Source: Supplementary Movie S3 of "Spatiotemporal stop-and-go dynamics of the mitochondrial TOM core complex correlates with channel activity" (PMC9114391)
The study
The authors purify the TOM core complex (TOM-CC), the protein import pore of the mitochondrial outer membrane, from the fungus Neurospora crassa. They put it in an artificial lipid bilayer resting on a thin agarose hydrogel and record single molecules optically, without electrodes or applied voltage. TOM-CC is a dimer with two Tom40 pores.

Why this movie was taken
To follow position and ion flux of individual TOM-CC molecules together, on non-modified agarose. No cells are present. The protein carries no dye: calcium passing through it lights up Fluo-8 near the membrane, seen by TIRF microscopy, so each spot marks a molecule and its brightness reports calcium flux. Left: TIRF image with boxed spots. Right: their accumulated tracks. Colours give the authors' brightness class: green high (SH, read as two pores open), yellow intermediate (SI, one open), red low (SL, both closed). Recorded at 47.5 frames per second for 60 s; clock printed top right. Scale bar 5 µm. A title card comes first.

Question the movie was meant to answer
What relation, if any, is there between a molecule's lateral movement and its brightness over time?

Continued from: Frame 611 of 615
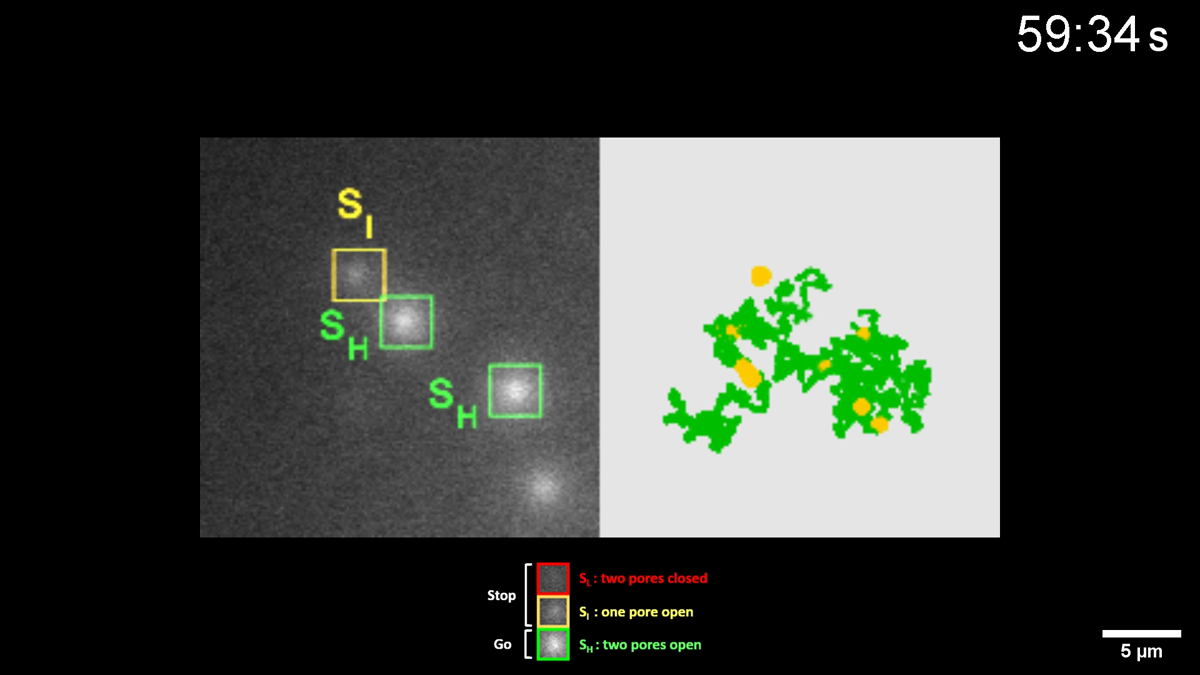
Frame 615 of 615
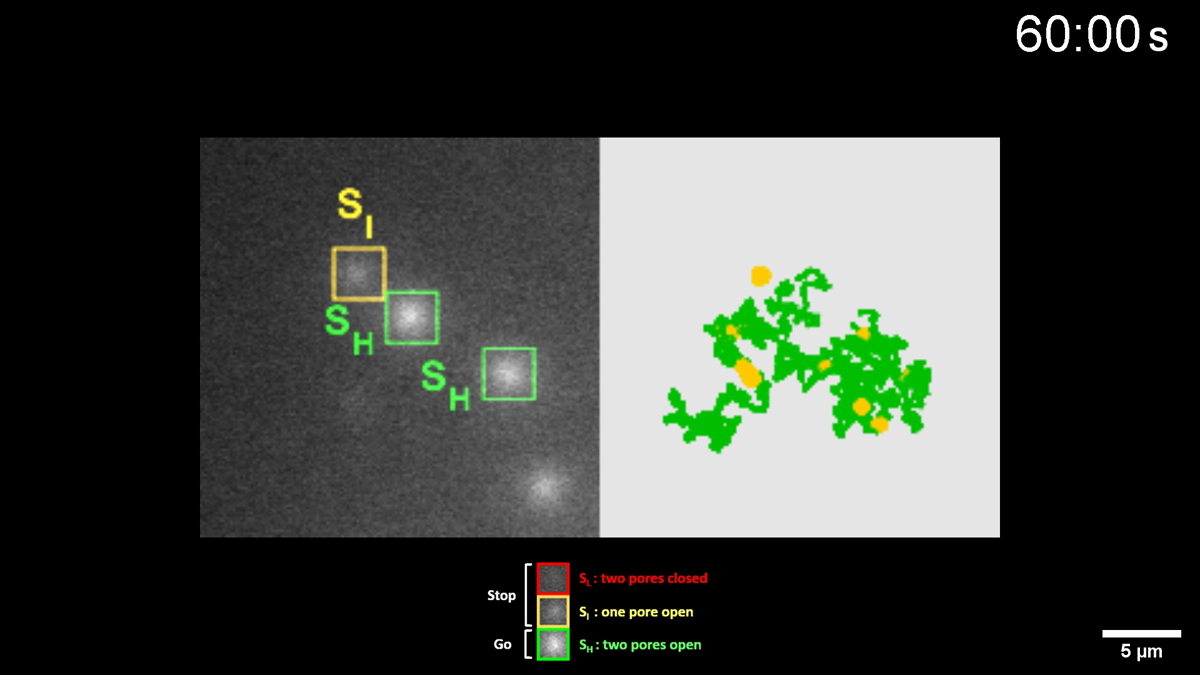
The long-mobile TOM-CC dimer ends the recording with another brief visit to intermediate permeability, probably one Tom40 pore closing and reopening. A small new SI patch appears in its track between 59:47 and 60:00. The molecule is back in SH but dimmer and more diffuse, only about 0.4 µm from its previous position after a step of about 0.75 µm. The released dimer also slows from about 0.8 to 0.4 µm, yet keeps full flux, so a small step alone does not reveal closure. The held complex stays at its site with weak SI flux, and the edge molecule still conducts.

Over the minute, long arrests went with low flux and wide travel with high flux, and two apparent releases coincided with full opening. Agarose contact, perhaps through Tom22, could explain this. However, held complexes switched between SI and SL without travel, and dark molecules are hard to place. The association is supported for sustained states; causal order is not resolved.

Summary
TOM-CC is the protein entry gate of the mitochondrial outer membrane. Here its Tom40 pores pass calcium, so Fluo-8 reports each complex's position and permeability together. One bright dimer wandered several micrometres as SH, went dark for under half a second at about 2.6, 5.6 and 9.5 s, and settled as SI within about 0.2 µm from 11 to 17 s. At about 17.1 s it jumped to SH and moved off; an identity swap with its neighbour is possible only later, while the two were merged. It then ranged widely as SH, with short SI visits near 34, 35, 39, 46 and 60 s and reversible dark spells near 45.3, 51 and 59 s. The neighbour stayed held for most of 54 s, mainly SI, with SL from 44.6 to 48.0 s and momentary drops at other times. At about 53.8 s it brightened to SH, and after a short return to SI it diffused away. The upper SL site became SI at 45.3 s and stayed in place. A faint fixed glow, about as weak as the SL site and 1.7 µm from the first resting place, was there throughout and is probably another mostly closed complex. Agarose probably held the slow complexes, perhaps through Tom22, but no contact is visible.

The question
Answered in part. Sustained states show a clear association: the mobile dimer moves about 0.7 µm (median) per 0.2 s at SH, while held SI complexes move about 0.06 µm, no more than localisation scatter (frames 151–207, 287–473). Its one long arrest began, and two releases occurred, within the same 0.2 s as the change in brightness (frames 149–151, 207–209, 555–557). Brief changes do not follow the rule. Into and out of most short dips and dark spells the mobile dimer moved about 0.5 to 1 µm, as at full flux (71, 317, 341, 475, 525–533), and only the SI visit at 46 s came with clear slowing (483). Small steps occur at full flux (433–439, 515, 587), and held complexes switch between SI and SL without travel (201, 469–503, 513). Few molecules, poor localisation of dark ones and changes sharing one interval leave causal order unresolved. In the authors' movie of Tom40 alone, sampled views show every tracked molecule diffusing and classed as fully open, so stopping and dimming may need the other subunits.

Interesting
1. Held complexes switched between SI and SL in place (frames 469–515) but were not seen at SH until release. Holding may block one Tom40 pore while the other still gates. Switching is fairly sure; the one-pore block is speculative. Simulations in which Tom22 is restrained narrow the Tom40 pore and roughly halve cation flux (PMC12648644), so partial constriction of both pores is an alternative. Test: dwell times of many held molecules, with Tom22 lacking its soluble domains.

2. The mobile dimer usually went from SH to SL within 0.2 s with no SI view between (about 2.5, 9.3, 45.2 and 58.9 s), yet twice passed through SI (5.4 and 50.5 s). The two pores may sometimes close cooperatively, though a short SI stage could be hidden. Moderately unsure. Test: transition counts at the full 47.5 frames per second against an independent-pore model, with a dye on the protein to follow dark molecules.

3. The upper held complex showed three lasting levels that were all scored SI: weak from 45.3 s, nearly threefold brighter from 49.1 s, and in between from 50.8 s, without moving. A single half-open state does not explain this; Tom40 substates or depth in the evanescent field might. The levels are fairly sure, their cause is not. Test: simultaneous electrical recording of a held complex, or a protein-bound reference dye.

